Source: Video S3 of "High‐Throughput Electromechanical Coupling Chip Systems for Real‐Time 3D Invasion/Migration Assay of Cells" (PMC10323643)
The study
The authors build chips with transparent interdigitated electrodes on the glass floor, grow cancer cells on them under a collagen I gel, and compare electrical impedance readings with confocal imaging of the cells.

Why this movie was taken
It is part of the confocal imaging used as the optical comparison. Cells, most likely MDA-MB-231 human breast cancer cells (the legend does not name the line), are labelled with Cell Tracker Green CMFDA (green, whole cell) and start on the chip floor. A 3.0 mg/ml collagen I gel lies above them, with medium containing 10% serum on top as chemoattractant. No drug is mentioned. The movie opens with a title card; the view is the xy-plane, with time (T) and height (Z) printed. Stacks cover 300 µm of gel, 20× objective, every 30 min for 180 min in total. How planes and times are ordered in the file is not stated. Scale bar 50 µm.

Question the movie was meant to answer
Where are the labelled cells in the gel, plane by plane, and does this change over time?

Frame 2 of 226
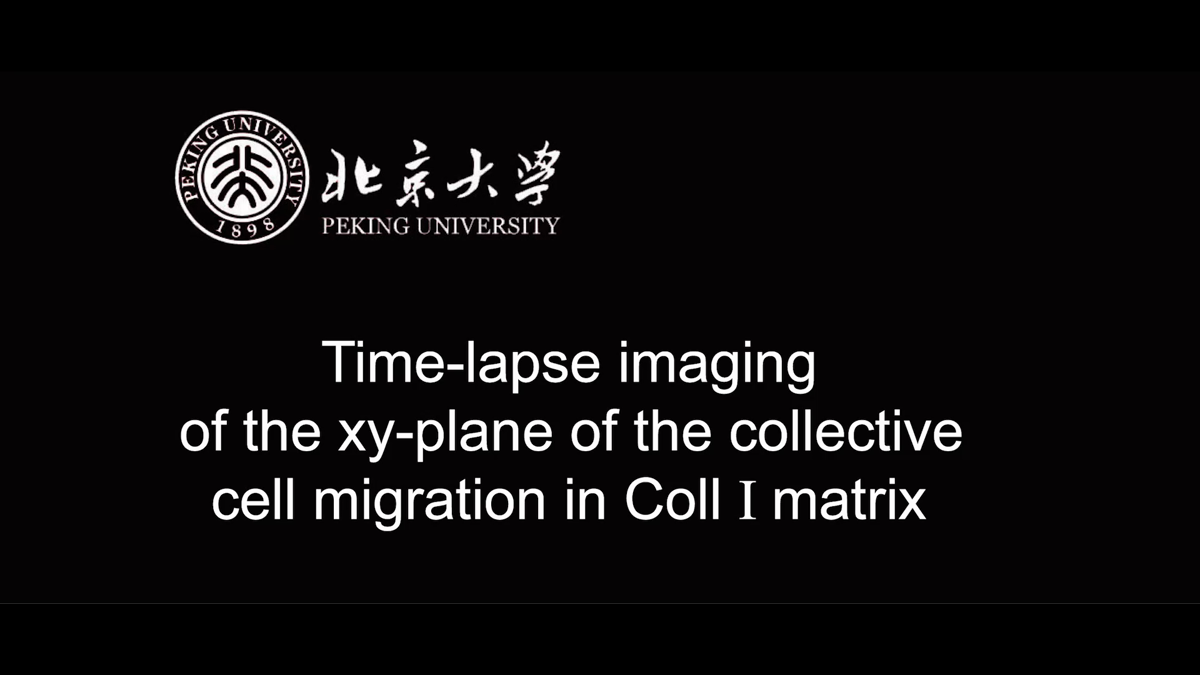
The system is a layer of cancer cells, probably MDA-MB-231 breast cancer cells, sitting on a chip floor beneath a 3.0 mg/ml collagen I gel, with 10% serum above as the lure. In other work, these mesenchymal-like cells invade by pushing out actin-driven protrusions, gripping collagen fibres through integrins and pulling the cell body forward with actomyosin. Where pores are narrower than the nucleus, they squeeze through or cut fibres with membrane-bound proteases such as MT1-MMP. Growth factors diffusing down from the serum could bias that movement upward. CellTracker CMFDA is trapped inside living cells after esterases cleave it and it couples to thiols such as glutathione, so it reports where cell bodies lie, but not the collagen, adhesions or protease activity.

The experiment asks which heights the cells occupy and whether that changes over 180 minutes. Such cells typically cover roughly 10–20 µm per hour in collagen, so probably only tens of micrometres, and a change of plane must not be mistaken for climbing.

The cells' state is still unknown, because this frame is only the title card. It calls the process "collective cell migration", a claim to test, since MDA-MB-231 cells often invade singly and several cells moving together need not be mechanically coupled.

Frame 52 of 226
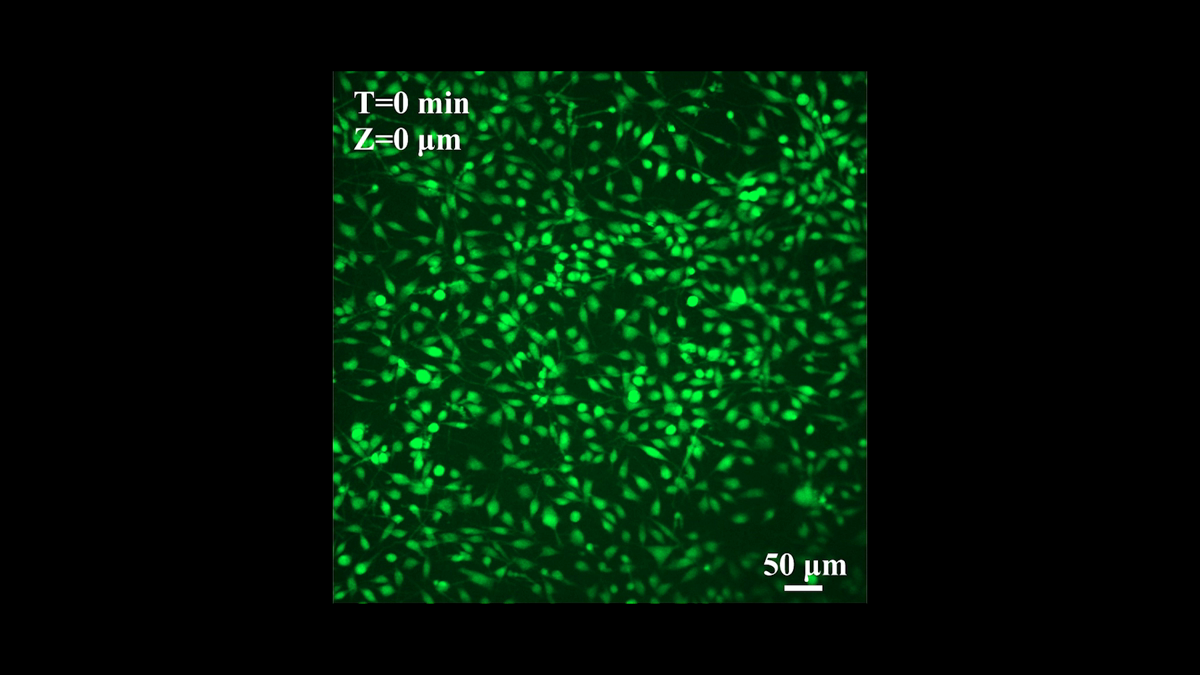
The cancer cells start as a dense, living, already spread population on the chip floor, which this first plane shows at T=0 min, Z=0 µm. Most have tapered, spindle-shaped bodies, and many extend long, thin processes between neighbours. That shape fits the mesenchymal MDA-MB-231 type: actin and microtubules extend the processes, while adhesions anchor the tips and let the cell hold tension along its length.

The cells point in many directions and leave dark gaps between them, so they look more like a crowded set of individuals than a sealed epithelial sheet. Nothing here yet supports mechanically coupled, collective migration, although touching cells could still influence each other.

A minority are round and carry more CellTracker signal, probably because a rounded cell is thicker; they could be dividing, weakly attached or dying. Cells in one corner are blurred, so the floor may not lie entirely in this plane, which matters when judging small climbs. No movement can be judged yet.

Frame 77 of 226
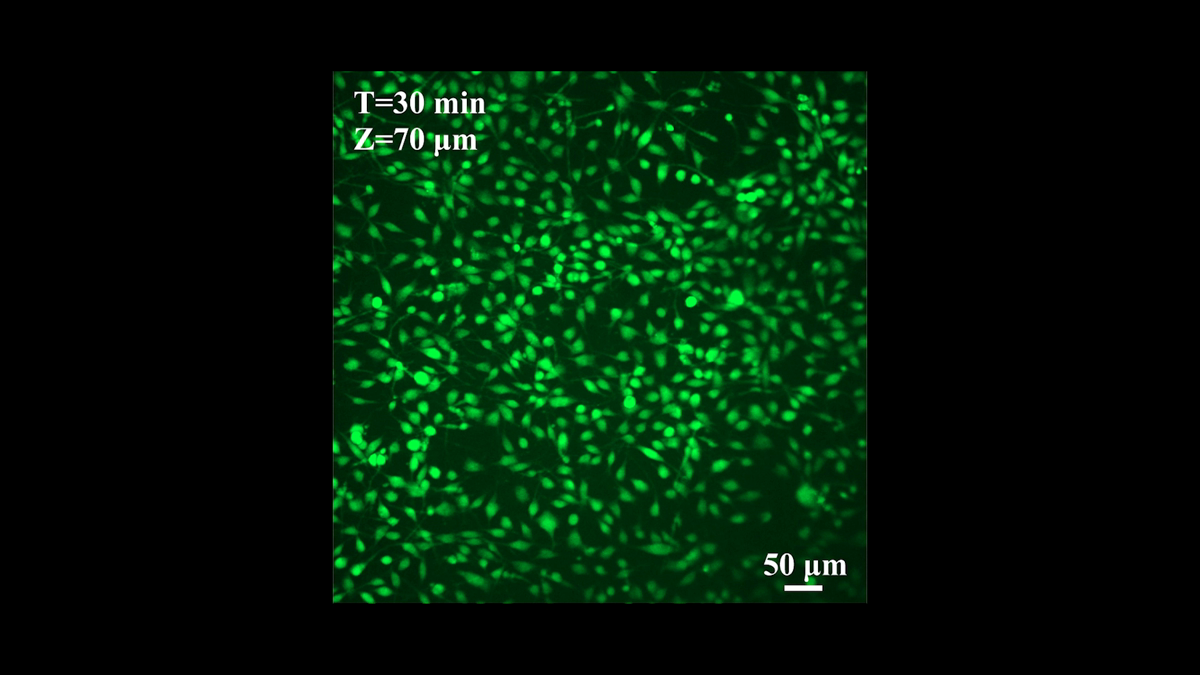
One cancer cell divides while the rest of the population keeps its arrangement over the labelled 30 minutes. A strongly labelled round cell, about 16 µm across, is replaced at the same spot by two parallel, flattened bodies about 12 µm wide with their centres 13 µm apart. That is how daughters look when the actomyosin ring has just cut a rounded mitotic cell in two, so at least some of the round minority are mitotic and the layer is still proliferating.

Nearly all other cells keep their neighbours and share a drift of about 3 µm. One strongly labelled rounded cell moves several micrometres beyond that, perhaps from weak adhesion.

The plane is labelled Z=70 µm. Climbing that far would require about 140 µm per hour, and cells squeezing singly through collagen would scramble their neighbours. The companion volume movie also shows the whole layer off the bottom of the imaged box at this time, so a wrong label is unlikely. A passive lift of the layer or a shifting height reference fits better. Shared arrangement alone does not show collective migration.

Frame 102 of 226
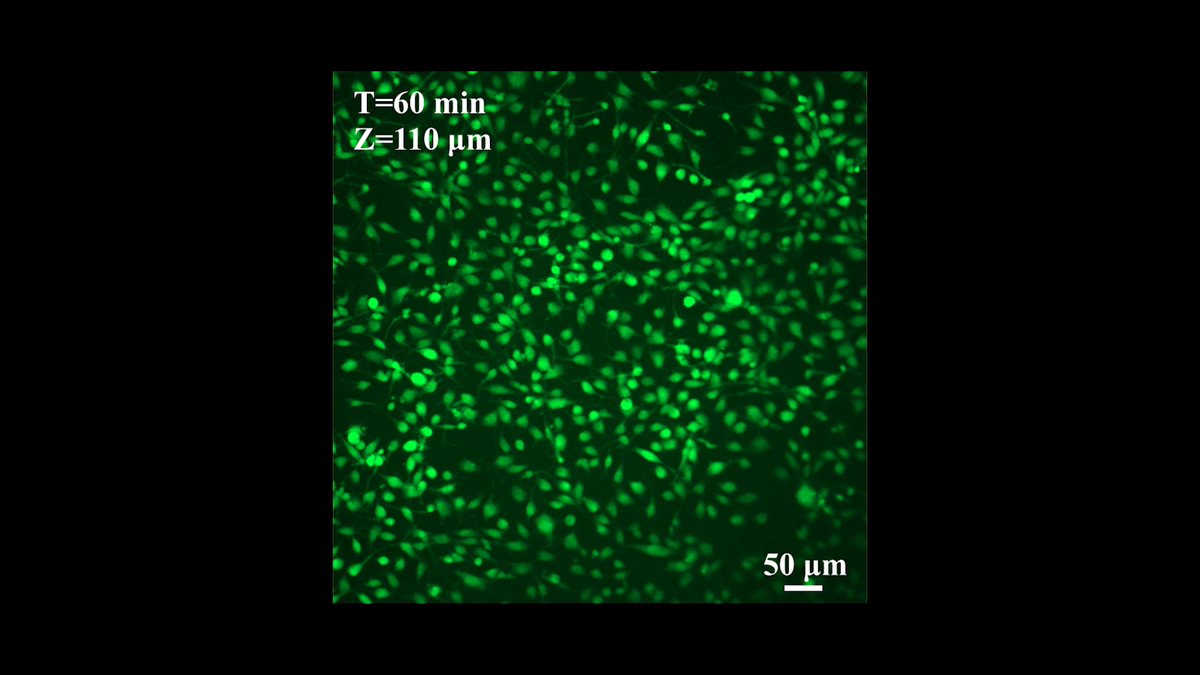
The cancer cells still behave as a nearly stationary population, making small local adjustments rather than invading. By the labelled 60 minutes the spindle cells, the row of rounded cells and the dark gaps keep their arrangement. Much of the layer shifts together by about 3 µm, less at one side, which fits stage drift or slight yielding of the substrate or gel better than directed crawling.

The two new daughter cells stay side by side and have begun to tilt apart. In the crowded centre, another cell pulls in its corners and becomes almost circular, without a clear gain in CellTracker signal. Actomyosin contraction and loosened adhesions could cause this, perhaps at mitotic entry.

The label climbs another 40 µm, to Z=110 µm, about 80 µm per hour, and hundreds of cells would have to keep pace without exchanging neighbours. Even the blurred corner persists, so the layer's tilt seems to travel with it. The companion volume movie now shows the space under the layer empty except for one small spot at its bottom. If that spot is fixed to the glass, the layer has really separated from the floor, which favours a passive lift over a moving height reference.

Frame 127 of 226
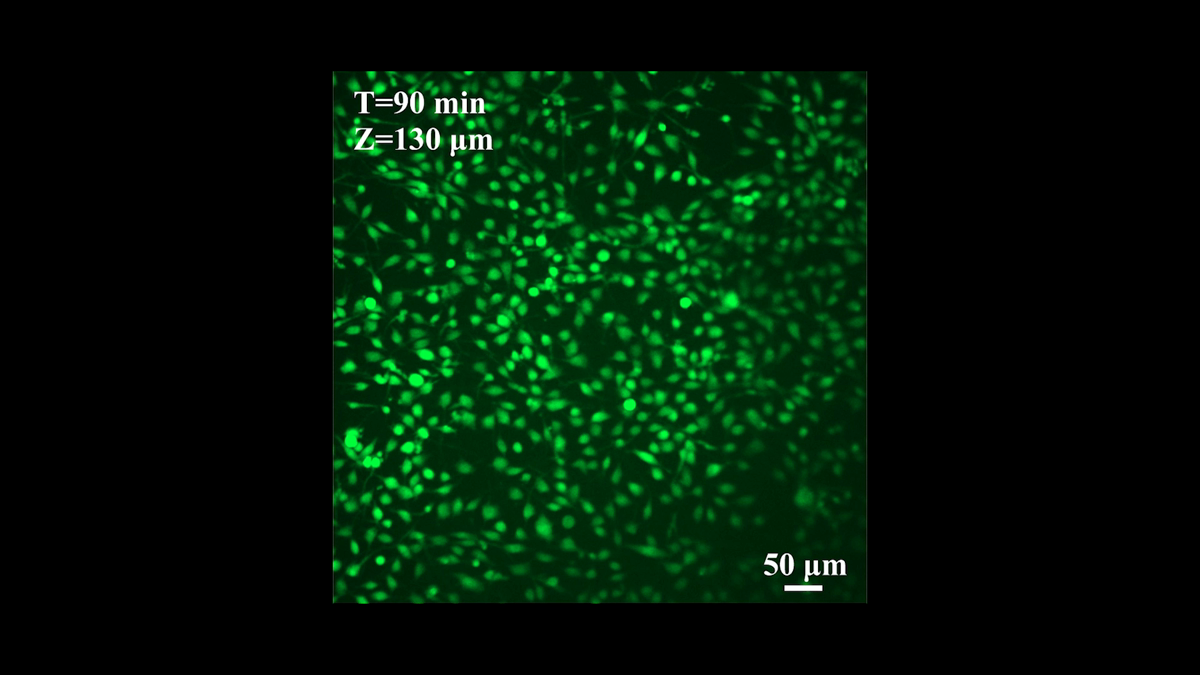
The cancer cells still hold their places as one population while the layer leaves the focal plane unevenly. By the labelled 90 minutes, the rounded cells and star-like cluster keep the same neighbours, but cells along one side have become dimmer and softer. Dye loss would dim cells without blurring them, so those cells more likely now lie out of plane. This qualifies my last note: the tilt is not simply carried along unchanged, perhaps because the gel or chip is shifting unevenly.

Most cells shift only a few micrometres. One rounded cell moves slightly against the drift of the star-like cluster, which could be weak crawling or uneven gel strain.

The labelled height rises in shrinking steps of 70, 40 and now 20 µm. Such slowing resembles gel swelling or thermal focus drift settling, although active climbing could also slow. Even this step equals 40 µm per hour, fast for collagen invasion, and nothing shows cells breaking away individually.

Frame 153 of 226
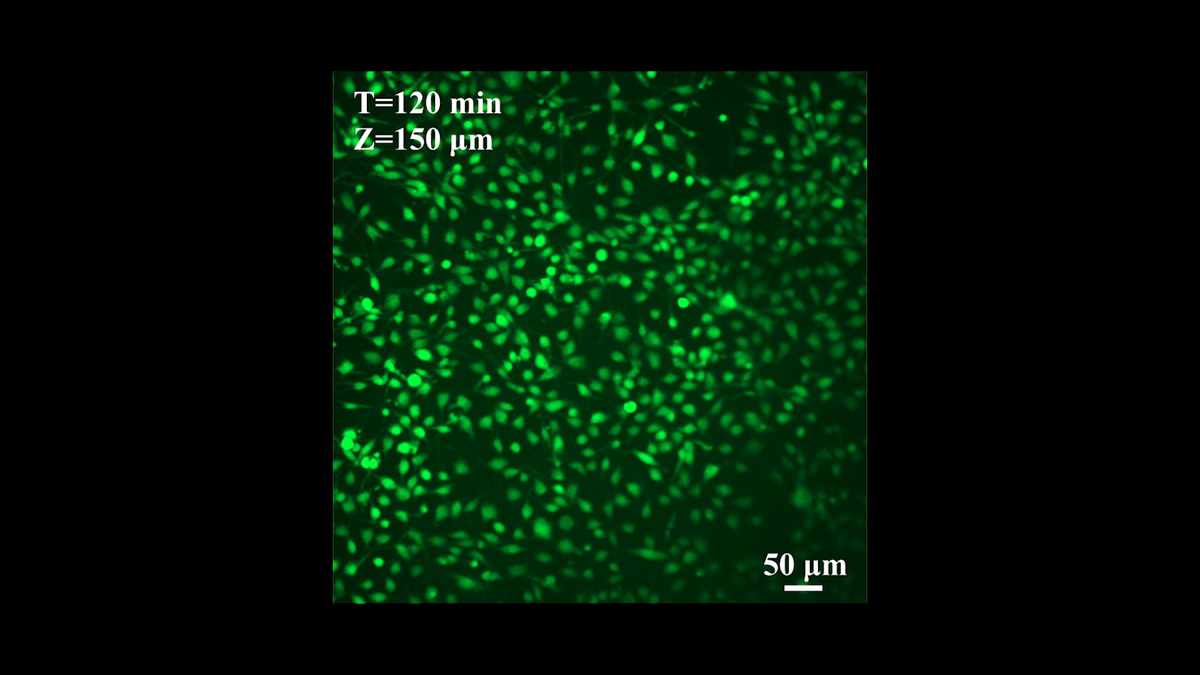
The cancer cells again remain an intact, nearly stationary population through the labelled 120 minutes. The tapered cells, long processes and rounded clusters keep their neighbours, and most shift about 3 µm in one shared direction. Stage drift or slight gel movement explains that better than steering toward serum, which lies above them.

Two neighbouring bodies near the edge of the field change individually. A moderately labelled body at the end of a thin process draws in from an elongated, double shape to a compact one only about 8 µm across, so retraction of the process fits better than mitotic rounding of a whole cell. Close by, a strongly labelled round cell becomes oval against its neighbour, which could mean early spreading, deformation by contact, or elongation before cytokinesis; it has not split. In the crowded centre, the cell that rounded by 60 minutes is still round and undivided.

The labelled height rises another 20 µm, to 150 µm, matching the last step, so the settling trend I proposed is no longer clearly supported. The persistent shared map, with one side still dim and soft, still argues against hundreds of cells independently threading through collagen.

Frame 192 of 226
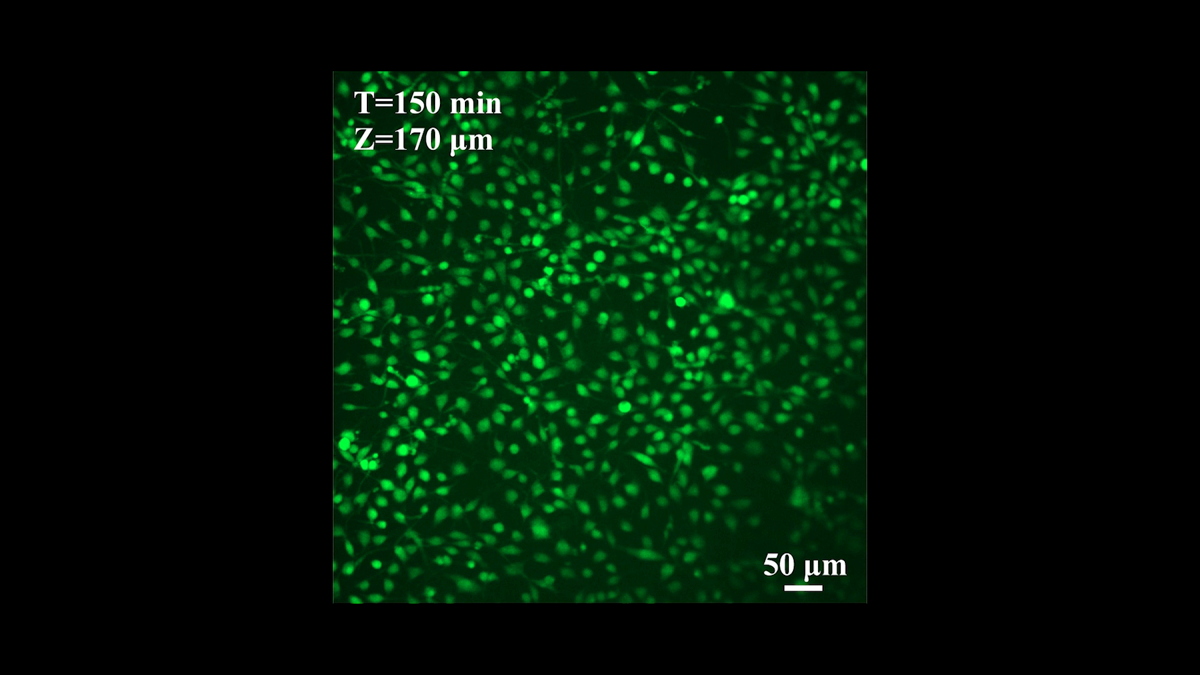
The cancer cells keep the same neighbours through the labelled 150 minutes, and their main motion is a shared sideways shift of a few micrometres. A cell at the edge of the field slides further into view with it, which points to drift of the stage or gel rather than crawling.

One strongly labelled rounded cell moves about 8 µm, roughly 5 µm beyond the shared drift. It probably holds the substrate weakly and is being tugged or rolling, since no leading protrusion is visible. The two daughters of the earlier division now move apart, from about 14 to 17 µm between centres, still compact rather than re-spread. The cell that rounded in the crowded centre remains a single disc after 90 minutes, so mitotic entry there is unconfirmed.

Many cell bodies look slightly fainter, while some fine processes look sharper and more beaded. A small focus shift toward the processes would explain both; bleaching or dye loss explains only the dimming, and beading could also reflect retraction or stress.

The labelled height climbs another 20 µm, the third equal step in a row, which further weakens my settling idea. Still no cells separate as invaders.

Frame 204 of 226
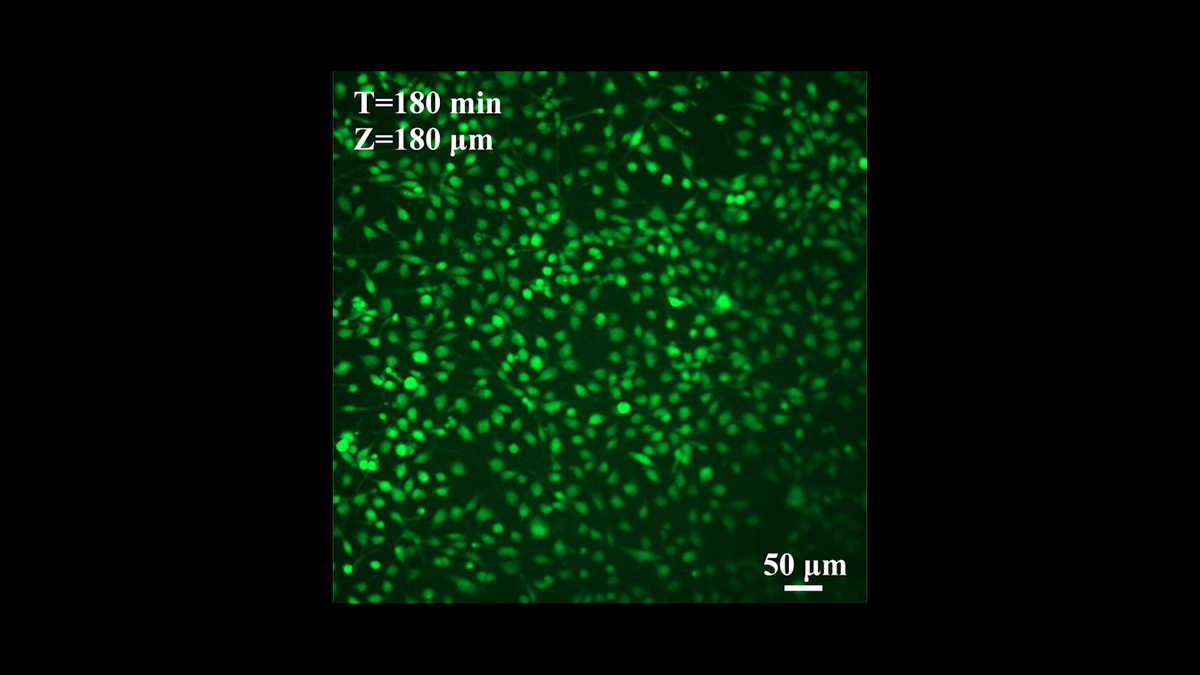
The cancer cells finish the labelled 180 minutes in the same neighbourhoods, but three rounded cells change state in different ways. Beside the star-like cluster, a strongly labelled round cell becomes a tapered wedge with a pointed end. Actin-driven protrusion and new integrin adhesions could stretch it this way.

In the crowded centre, the cell that had stayed round since 60 minutes becomes dimmer and irregular, with a larger and a smaller lobe. Late, unequal division or blebbing could look like this; I cannot resolve two daughters. Near the edge of the field, a strongly labelled round cell breaks up into a clump of small bright lobes. Blebbing of a dying cell is the likeliest reading, though violent non-lethal blebbing or an abnormal division could look similar without a death marker. Other bright cells stay round, so this is not a population-wide response.

The layer again shifts sideways together by a few micrometres. The label rises only 10 µm, to 180 µm, partly reviving the settling idea I had weakened. That last step alone is a plausible crawling speed, but 180 µm in three hours with neighbours preserved still is not convincing invasion, and shared movement does not establish collective migration.

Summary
The cells, probably MDA-MB-231, form a crowded population of spindle-shaped individuals with long processes beneath a collagen gel. In other work, such cells invade by extending actin protrusions, gripping collagen through integrins and contracting with actomyosin. Here CellTracker reports cell bodies, not those molecules or the collagen.

From 0 to 180 minutes nearly all cells kept their neighbours. Their bodies drifted sideways together by about 3 µm per step, 18 µm in all, while most moved only 1–2 µm per step relative to that drift. By 90 minutes one side had dimmed and blurred, so the layer probably tilted or deformed relative to focus. A few cells acted individually. One round cell divided between 0 and 30 minutes, and its daughters were about 23 µm apart by 180. A central cell rounded by 60 minutes, stayed round to 150 and was two-lobed at 180. In that last interval another round cell became a wedge, probably by spreading, and a third broke into small lobes, probably blebbing or dying. The printed height rose from 0 to 180 µm, too fast and too orderly for convincing independent invasion.

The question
The movie shows where cells lie in xy within one plane per time: 0 µm at 0 minutes (frame 52), 70 at 30 (77), 110 at 60 (102), 130 at 90 (127), 150 at 120 (153), 170 at 150 (192) and 180 at 180 (204). Plane and time change together, so alone it cannot show how many cells stayed below or moved ahead.

The companion volume movie fills that gap. At each time the visible cells form one layer, at roughly the printed height, with none clearly ahead and, from 60 minutes, only one small spot left at the bottom. Cells too dim for the rendering could be missed. The position of the layer therefore does change, but as a whole. If the spot is fixed to the glass, the layer truly rose; it could instead be debris or a reflection. The conserved map of neighbours favours a gel and cell layer lifted together over hundreds of cells climbing, at up to 140 µm per hour against roughly 12–18 µm per hour for elongated MDA-MB-231 cells in softer collagen (PMC13345270). Collective migration is not demonstrated.

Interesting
1. The cells divide and change shape while being carried upward. One division is clear, yet two other strongly or newly rounded cells stay undivided for 90 minutes or more; mitosis in HeLa cells takes about 52 minutes (PMC3180452). Weak adhesion, mitotic arrest or damage is possible. Sure of the division, moderately sure of the persistence, unsure of its cause. Test with a histone reporter, a death dye and five-minute imaging.

2. In the last half hour one round cell becomes a wedge, one two-lobed and one a clump of lobes, while others stay round, so roundness here probably hides several states: loose attachment, mitosis and dying. Sure of the shape changes, unsure of the fates. Test with LifeAct, paxillin, annexin V and integrin-β1 blockade.

3. The map stays intact while the layer rises and one side leaves focus. The gel could be swelling, detaching from the glass or being pulled by the cells. Low confidence in which. Impedance would fall with cell coverage in any of these cases, so a lifted gel could mimic invasion on the chip. Test with beads in the gel and fixed on the glass, collagen reflection, and blebbistatin or cell-free controls.

